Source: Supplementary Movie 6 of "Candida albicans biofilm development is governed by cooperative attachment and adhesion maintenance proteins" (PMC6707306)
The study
The authors pass medium over a coverslip surface in a flow chamber (shear force 0.8 dynes/cm2, an estimate for saliva in the mouth), film the fungus C. albicans for up to 18 h, and compare wild-type cells with deletion mutants for attachment, detachment and biomass.

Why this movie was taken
It shows one mutant, Δsfl1, which lacks the transcription factor gene SFL1. Dark-field transmitted light, single panel, no fluorescent marker: cells scatter light and look bright on a dark background, and summed brightness is the paper's measure of biomass. Flow runs from right to left. From 0 to 2 h the medium carries cells (1×10^6 per ml), with an image every 2 min; from 2 h it is cell-free, with an image every 15 min, so the time step jumps there. The clock (hours) is at upper left. The slide is at 23 °C, the cell flask at 37 °C. Scale bar 50 µm.

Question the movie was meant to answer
How do cells without SFL1 behave on the surface under flow, and how do their shape and the amount of attached material change, if at all, over time?

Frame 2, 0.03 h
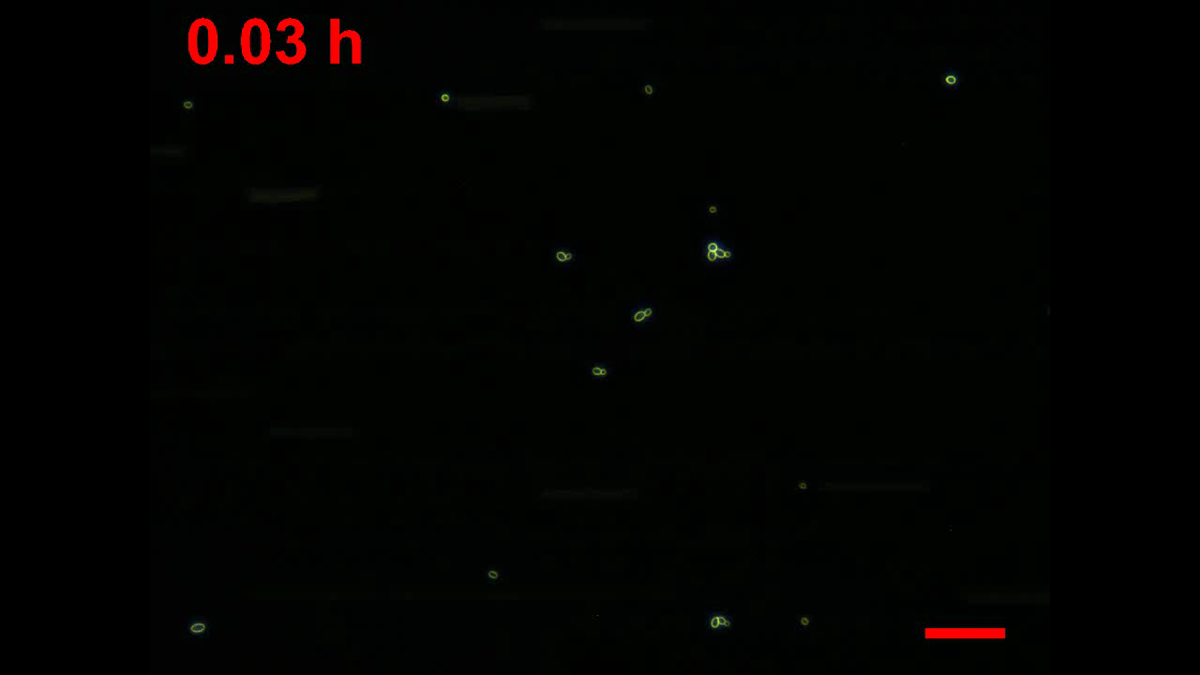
This is the seeding stage: *Candida albicans* yeast cells lacking SFL1 ride in the medium, and a few have already been caught on the coverslip. The fungus can grow as budding yeast or as filaments (hyphae and pseudohyphae). Wall adhesins such as the Als proteins and Hwp1 grip surfaces and other cells, and many of them are switched on with the hyphal programme. In other work, Sfl1 is a heat-shock-factor-type repressor that restrains filamentation and adhesion genes, opposing activators such as Flo8 and Sfl2, and its loss promotes filaments and cell clumping. The experiment therefore asks whether cells without this brake hold on, filament and build biomass under saliva-like shear, or are swept away.

About fourteen single cells or small groups are sharp, so they stayed still during the exposure and are probably attached. They are round to oval, roughly 3–7 µm across, and several carry a bud or paired cell, while two groups hold about three or four cells; whether these arrived together or met on the glass cannot be told yet. Cells still in the stream smear into streaks along the flow. No filament is visible, so loss of Sfl1 has not made these cells visibly hyphal at the start. Most of the surface is bare, giving a very low starting biomass.

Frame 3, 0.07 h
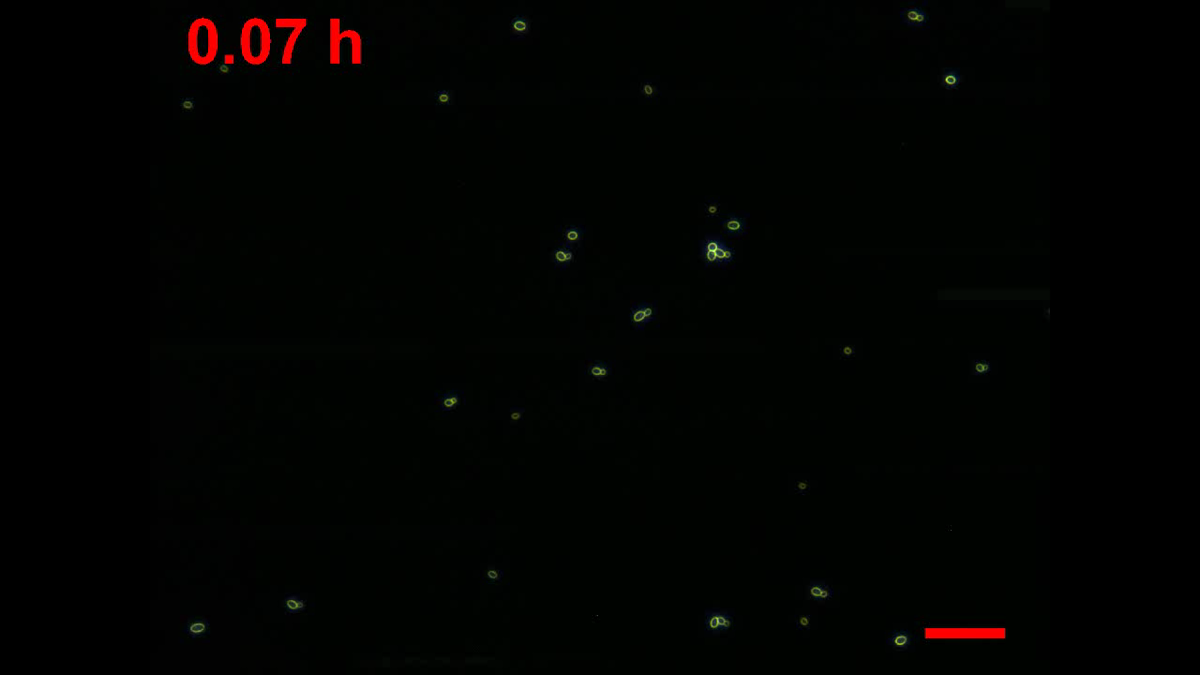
Attachment outpaces loss: all fourteen cells or groups seen earlier are still in place, and about twelve new ones have joined them in two minutes, nearly doubling the occupied sites. Budding takes an hour or more, so the extra biomass comes from cells captured from the stream, not from growth. Cells without Sfl1 thus bind the glass quickly and resist this shear, at least over minutes. The grip probably comes from wall adhesins already present plus nonspecific surface forces, since two minutes is too short to make much new adhesin.

Several newcomers are mother–bud pairs, so joined cells can arrive as a unit; this makes it plausible, though unproven, that the early three- to four-cell groups did too. Most newcomers land on bare surface. Two settled roughly 15 µm from attached cells without touching them, which may be chance, so cell-to-cell adhesion is not yet evident. All cells remain yeast-form.

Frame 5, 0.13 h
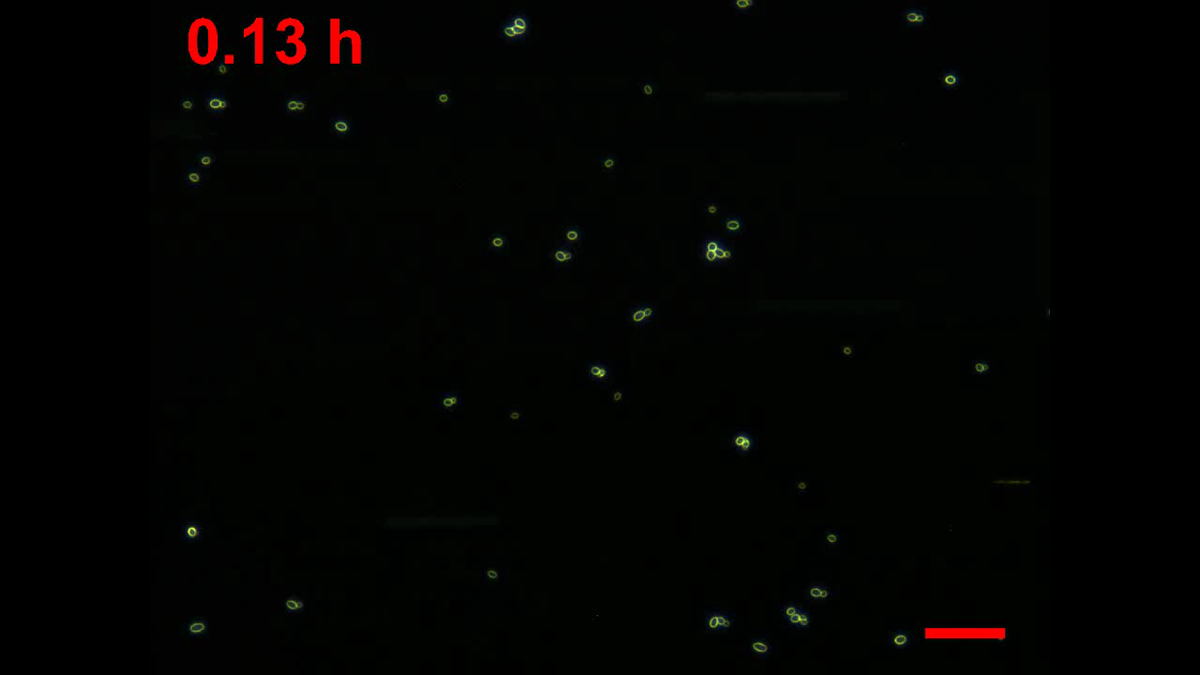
Cells lacking Sfl1 now catch on other cells as well as on glass. This updates the earlier view that cell-to-cell adhesion was not evident, and it shows that groups can assemble in place. One attached cell gains a neighbour and becomes a group of about three, and another single cell likewise becomes part of a three-cell group. A mother–bud pair also appears to gain a cell. Gains this fast must be captures, not budding.

The contacts vary in strength: one newcomer touched an attached single cell for a moment and was gone two minutes later, while its partner stayed. Cell–cell bonds, probably wall adhesins such as Als proteins, may need time or several contacts to resist shear. Several partners sit on the downstream side, perhaps sheltered from flow, but so few cases could be chance.

Glass capture still dominates: about thirteen new sites join the earlier twenty-six, all of which persist. Every cell remains yeast-form.

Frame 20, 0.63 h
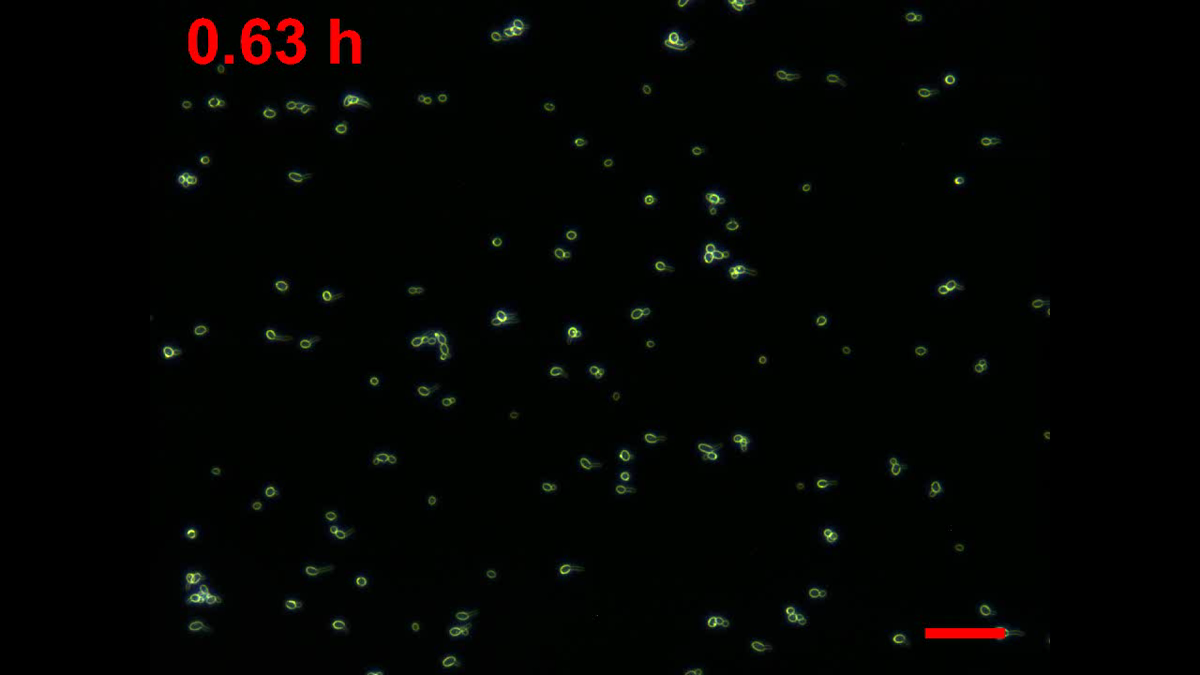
Δsfl1 cells have begun to filament. Many later arrivals already carry a narrow germ tube when first seen, so some tubes probably started in the 37 °C flask, and a few lengthen slightly after landing. Most early settlers, now at 23 °C, are still round or budded, though some show short outgrowths. In the paper's wild-type movie, filmed on the same schedule at 23 °C, attached cells are budded chains without germ tubes at this time. Losing the Sfl1 brake therefore probably lets these cells filament, although this compares one field of each strain.

Attachment still drives biomass: occupied sites rise from 39 to about 107, more slowly per minute than at first, and essentially all earlier sites persist. Captures also build clusters, including a chain that gains cells stepwise, which supports cell-to-cell adhesion. Not every bond holds: a large cell that joined a small group at 0.27 h had left it by 0.40 h, when a similar cell sat about 24 µm downstream, probably recaptured by the glass.

About four-fifths of the elongated cells and pairs point their thin end upstream. Buds on the earliest settlers did so too, and wild-type pairs share the bias, so landing and drag probably set this alignment rather than tube growth.

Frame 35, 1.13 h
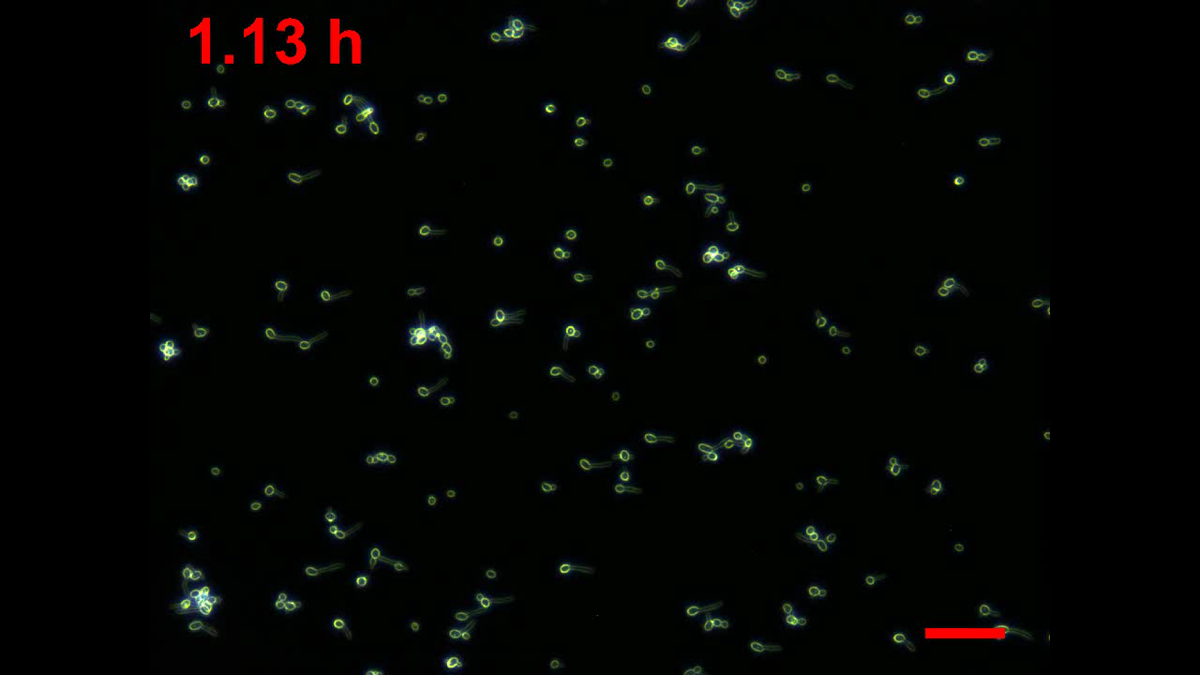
Attached Δsfl1 cells now filament in place: existing tubes lengthen by roughly 5–8 µm in half an hour, one reaching its neighbour. Several settlers that were round or budded, or bore only a short outgrowth, now carry clear tubes. Much elongation therefore occurs on the 23 °C slide, though warmth before landing may have primed it. Polarised secretion of membrane and wall enzymes to the tip probably drives it. Some new tubes point across the flow, so flow does not fix their direction. Many cells remain yeast-form.

Nearly all earlier sites persist, but only about 15 appear on bare glass, against some 60 in the preceding half hour. Ample bare glass argues against saturation; the suspension may hold fewer free cells as they clump or settle upstream. Existing clusters gain cells, some several at once and others stepwise, so cell-to-cell capture contributes more of the added biomass. One loose group rearranged, showing weaker anchorage. Cells in the paper's wild-type movie also cluster during seeding but stay as budded chains, so capture onto neighbours does not require Sfl1 loss, whereas early tube growth probably does reflect it.

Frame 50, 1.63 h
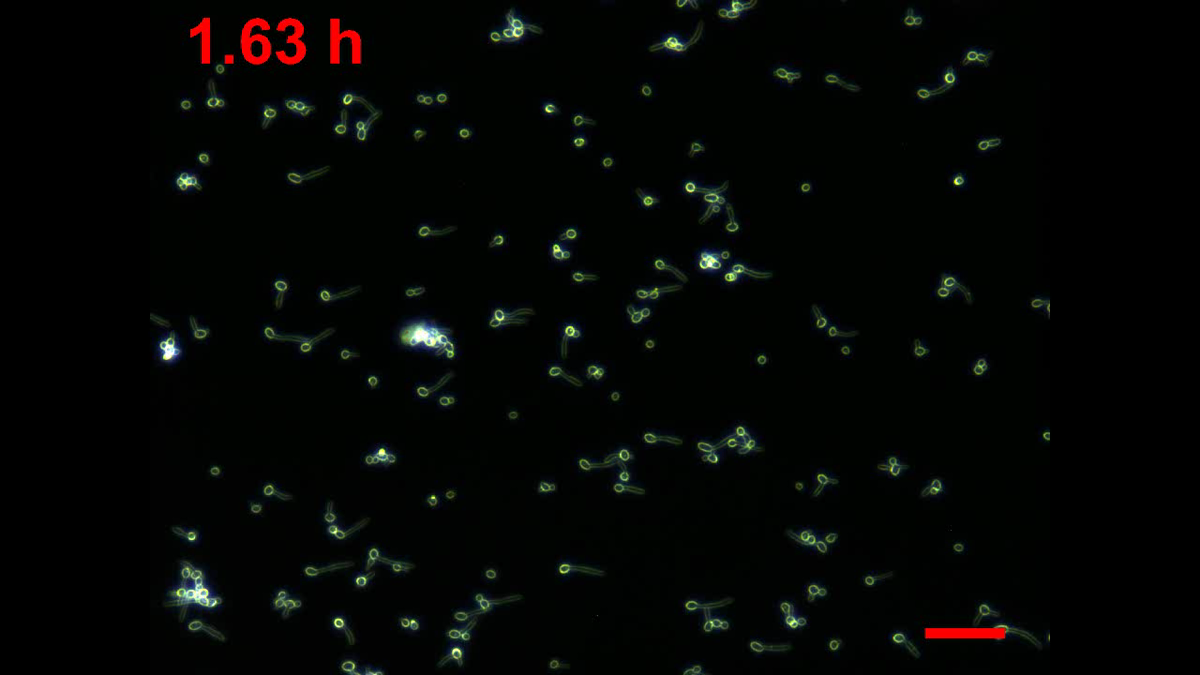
Cell-to-cell capture is now the main source of new mass, but the bonds do not always hold. The largest Δsfl1 cluster gained its first out-of-focus cells by 1.30 h, then a bright mass on its downstream side. These cells probably hang off the glass, held by wall adhesins or tangled tubes. Another group added cells in a chain until 1.47 h, then lost its bright end by 1.53 h, leaving the founder with its long tube, a neighbour and a realigned pair. This is the first clear detachment of several cells together: drag rises as a clump projects into the flow, while only a few cells anchor it.

Single cells mostly stay put, and only a handful of new ones reach bare glass. Existing tubes add about 6–8 µm in the half hour, no faster than before, and more settlers sprout. Some cells remain plain yeasts, so the response is uneven between cells.

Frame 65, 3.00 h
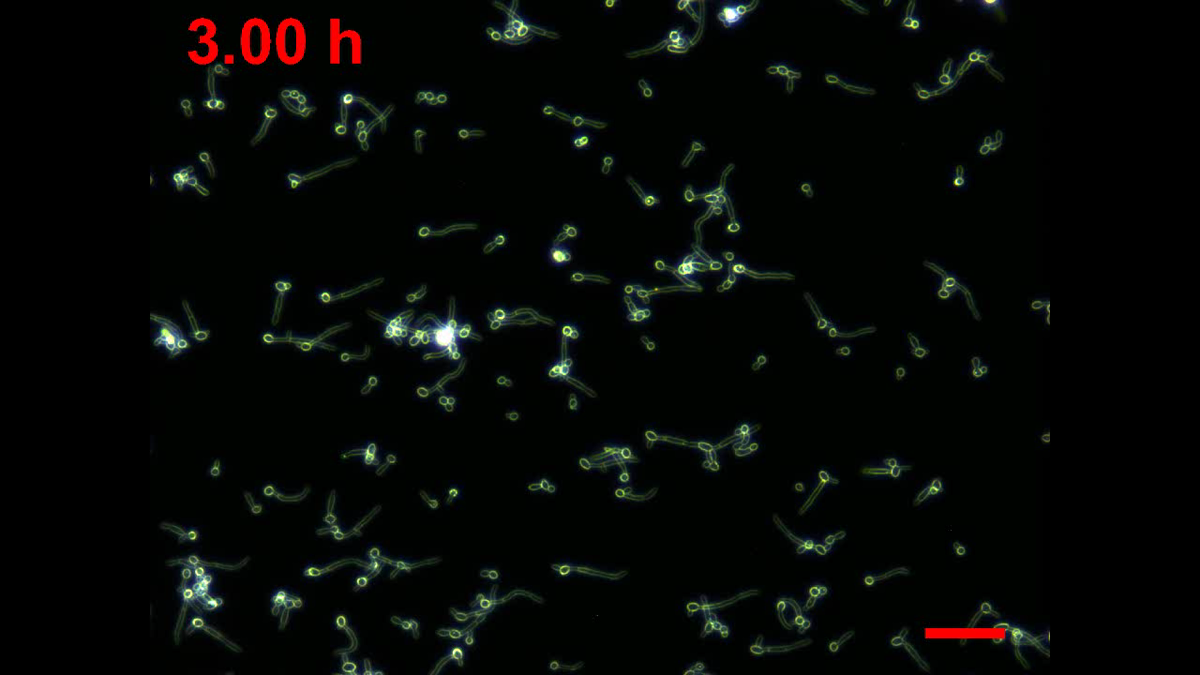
Growth is now adding biomass alongside capture: attached Δsfl1 cells elongate and bud in place after the medium becomes cell-free at 2 h. Well-isolated tubes gain roughly 13–17 µm in 1.4 h, about 10–12 µm per hour, so extension is steady or slightly slower, perhaps because 23 °C limits wall synthesis. Many settlers that stayed plain yeasts now carry a bud, and others a tube. Cells lacking Sfl1 are therefore not all committed to filamentation; the two programmes run side by side. Longer tubes reach neighbours, joining separate sites into small networks.

The mass that hung downstream of the largest cluster dropped into focus by 1.67 h as a cell row, probably gaining glass anchors rather than being torn away. Between 1.97 and 2.00 h, just as the medium was switched, a small group apparently shifted about 20 µm downstream and caught on a filamentous neighbour, and a few single cells came or went, so the switch may have disturbed loosely held cells. A few new clumps also appear by 2.50 h, probably late arrivals or dislodged upstream cells. Most sites persist.

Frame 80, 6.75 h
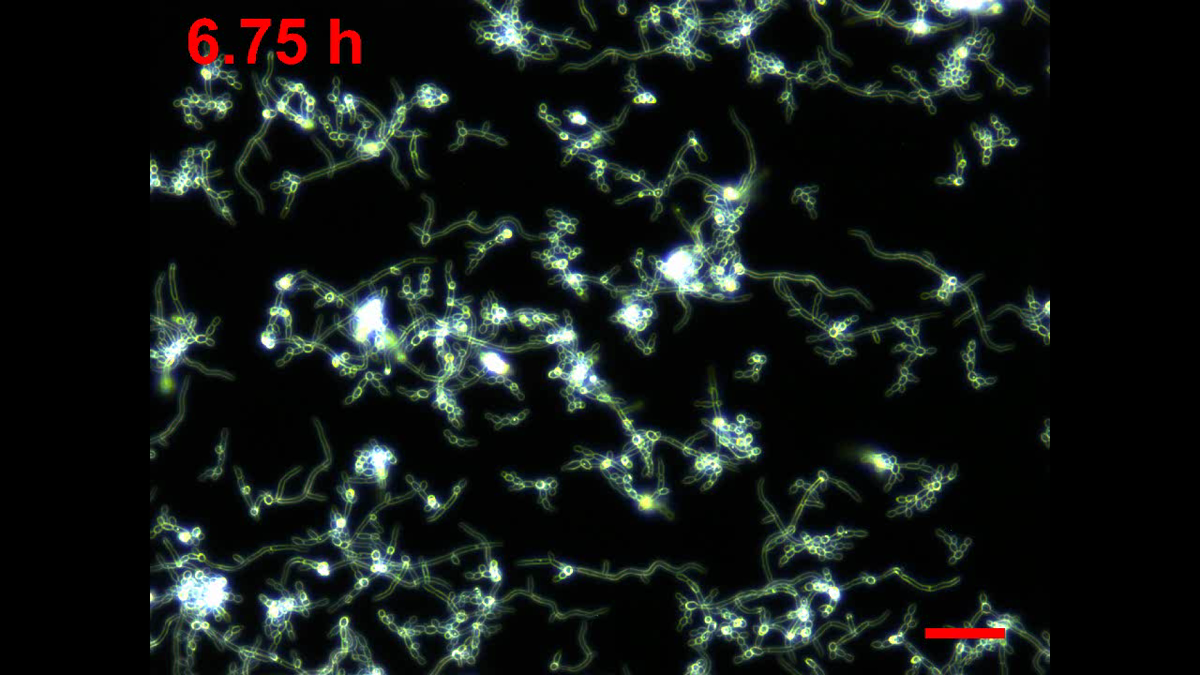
Growth of the attached Δsfl1 cells is now the main source of biomass: daughters stay joined to their founders, turning scattered sites into merging microcolonies. Covered area grows from about 6% to 24% of the field, doubling roughly every 1.6–2.2 h, much as exponential growth predicts. Two processes feed it. Growing sites multiply, as buds and short branches appear along older filaments and on mothers, and some mothers send out a second tube from the opposite end. Tips also speed up gradually: traced tubes extend at about 12 µm per hour until 4–5 h, then at about 17 µm per hour. Isolated yeasts become clusters of about four to eight round or elongated cells, the latter resembling pseudohyphae. Budding and filamentation thus coexist even within one colony; loss of Sfl1 does not lock cells into hyphae. In the paper's wild-type field, cells make no long tubes and covered area falls over the same hours, so retention and spread here probably depend on losing Sfl1.

Most founders persist, but some masses are poorly anchored. Bright, out-of-focus clumps appear abruptly on several colonies between 4.00 and 5.50 h, probably dislodged upstream cells or lifted local growth, and the largest cluster's raised mass disappears or shifts by 6.00 h. Some blurred loose ends trail downstream, showing drag on projecting cells.

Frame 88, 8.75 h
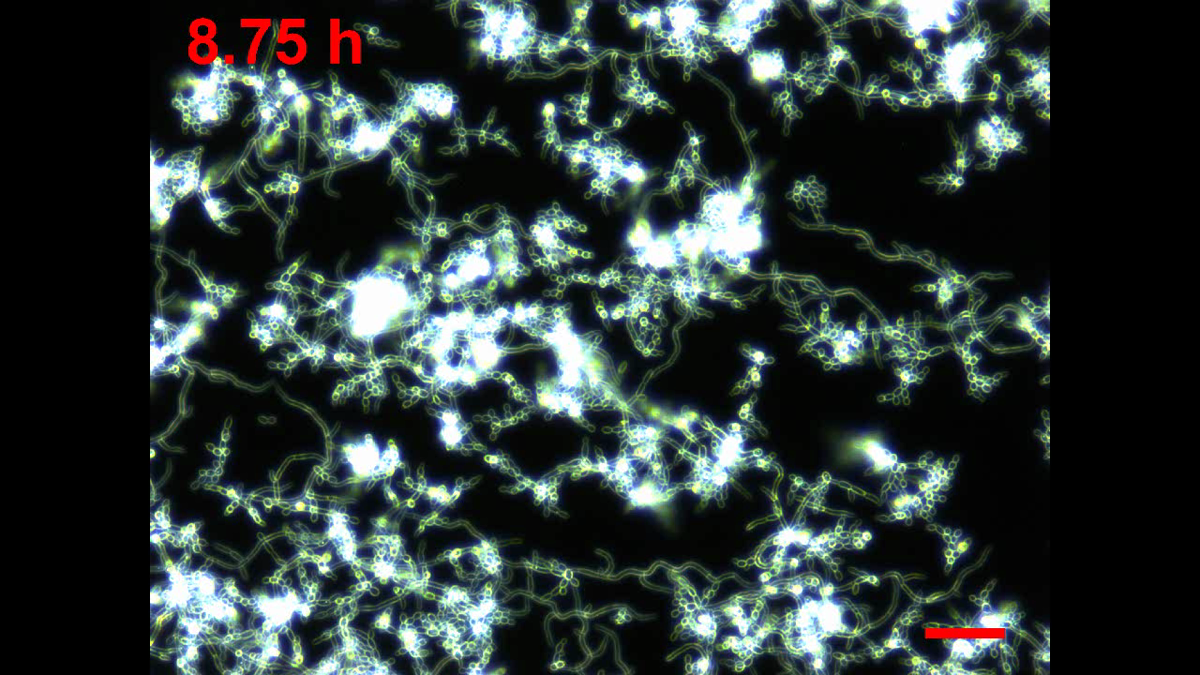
Attached Δsfl1 cells are now building upward as well as outward, turning microcolonies into thick, interconnected biofilm. Retained daughters pile over their mothers until colony cores become too bright to resolve, so summed brightness may underestimate biomass there. An isolated rosette of round cells more than doubles, while long tubes grow out of other colonies and bridge bare glass, so both programmes still coexist.

The best-traced tube gains about 40 µm, or 20 µm per hour on average, and a second extends as fast, continuing the gradual rise in tip speed. Longer filaments may supply more cytoplasm and secretory vesicles to each tip. Covered area nevertheless doubles more slowly, reaching about half the field, because new cells increasingly overlie old ones.

Anchorage remains uneven. One raised clump collapses by 7.00 h and cells appear beside it downstream, probably dragged over and recaptured. Blurred masses added by 8.50 h may be lifted growth or captured cells. Gain far exceeds visible loss, so these cells accumulate biomass under flow without Sfl1.

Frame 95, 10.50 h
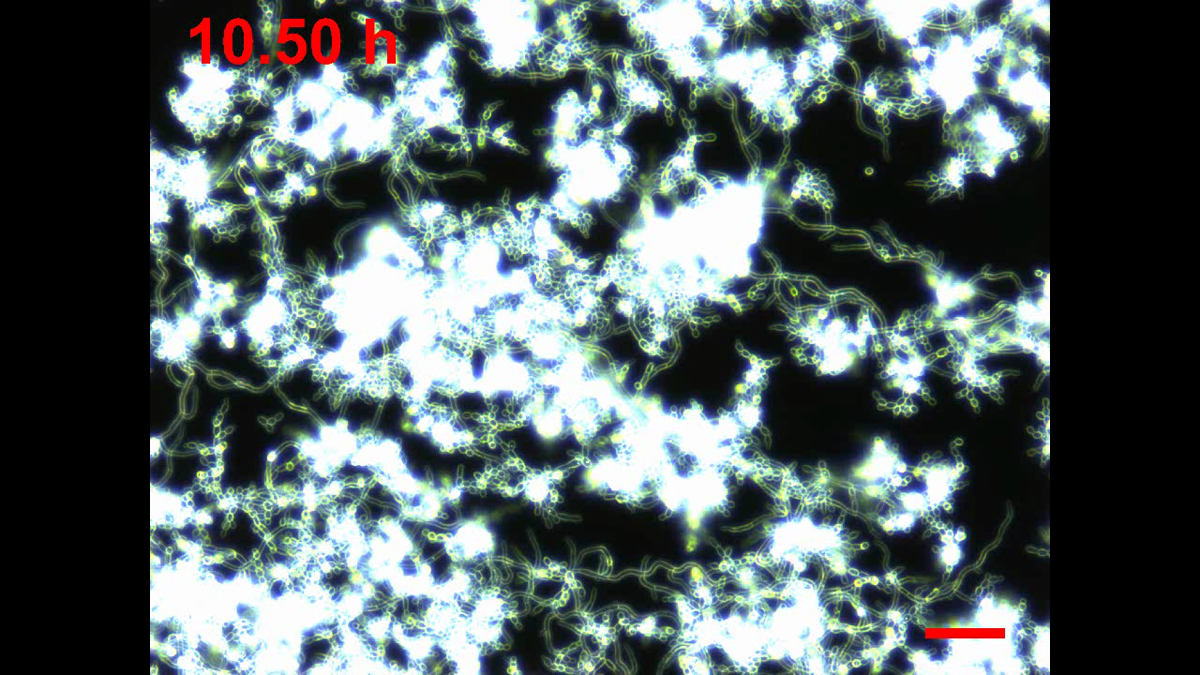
Attached Δsfl1 cells are now closing the gaps between colonies, turning a network of microcolonies into nearly continuous biofilm across the centre and the lower downstream part of the field. Budding probably does most of this filling. Packed round and oval daughters spread gradually between older filaments, which act as a scaffold, and cover glass that was bare at 8.75 h. An isolated pair becomes about four or five cells and the rosette enlarges again, fitting a doubling time of roughly 1.5–2 h at 23 °C.

Filaments still extend: one exposed tip gains about 30 µm, or 17–18 µm per hour, so tip growth stays brisk but shows no further acceleration. Sfl1 loss still permits both forms.

The bright cores widen and fuse steadily, with no large detachment visible, and the clump with a blurred downstream tail persists as its surroundings fill in. Entangled filaments and retained daughters probably reinforce anchorage. One round cell appears alone on bare glass, perhaps shed and recaptured. Saturated cores increasingly hide added biomass.

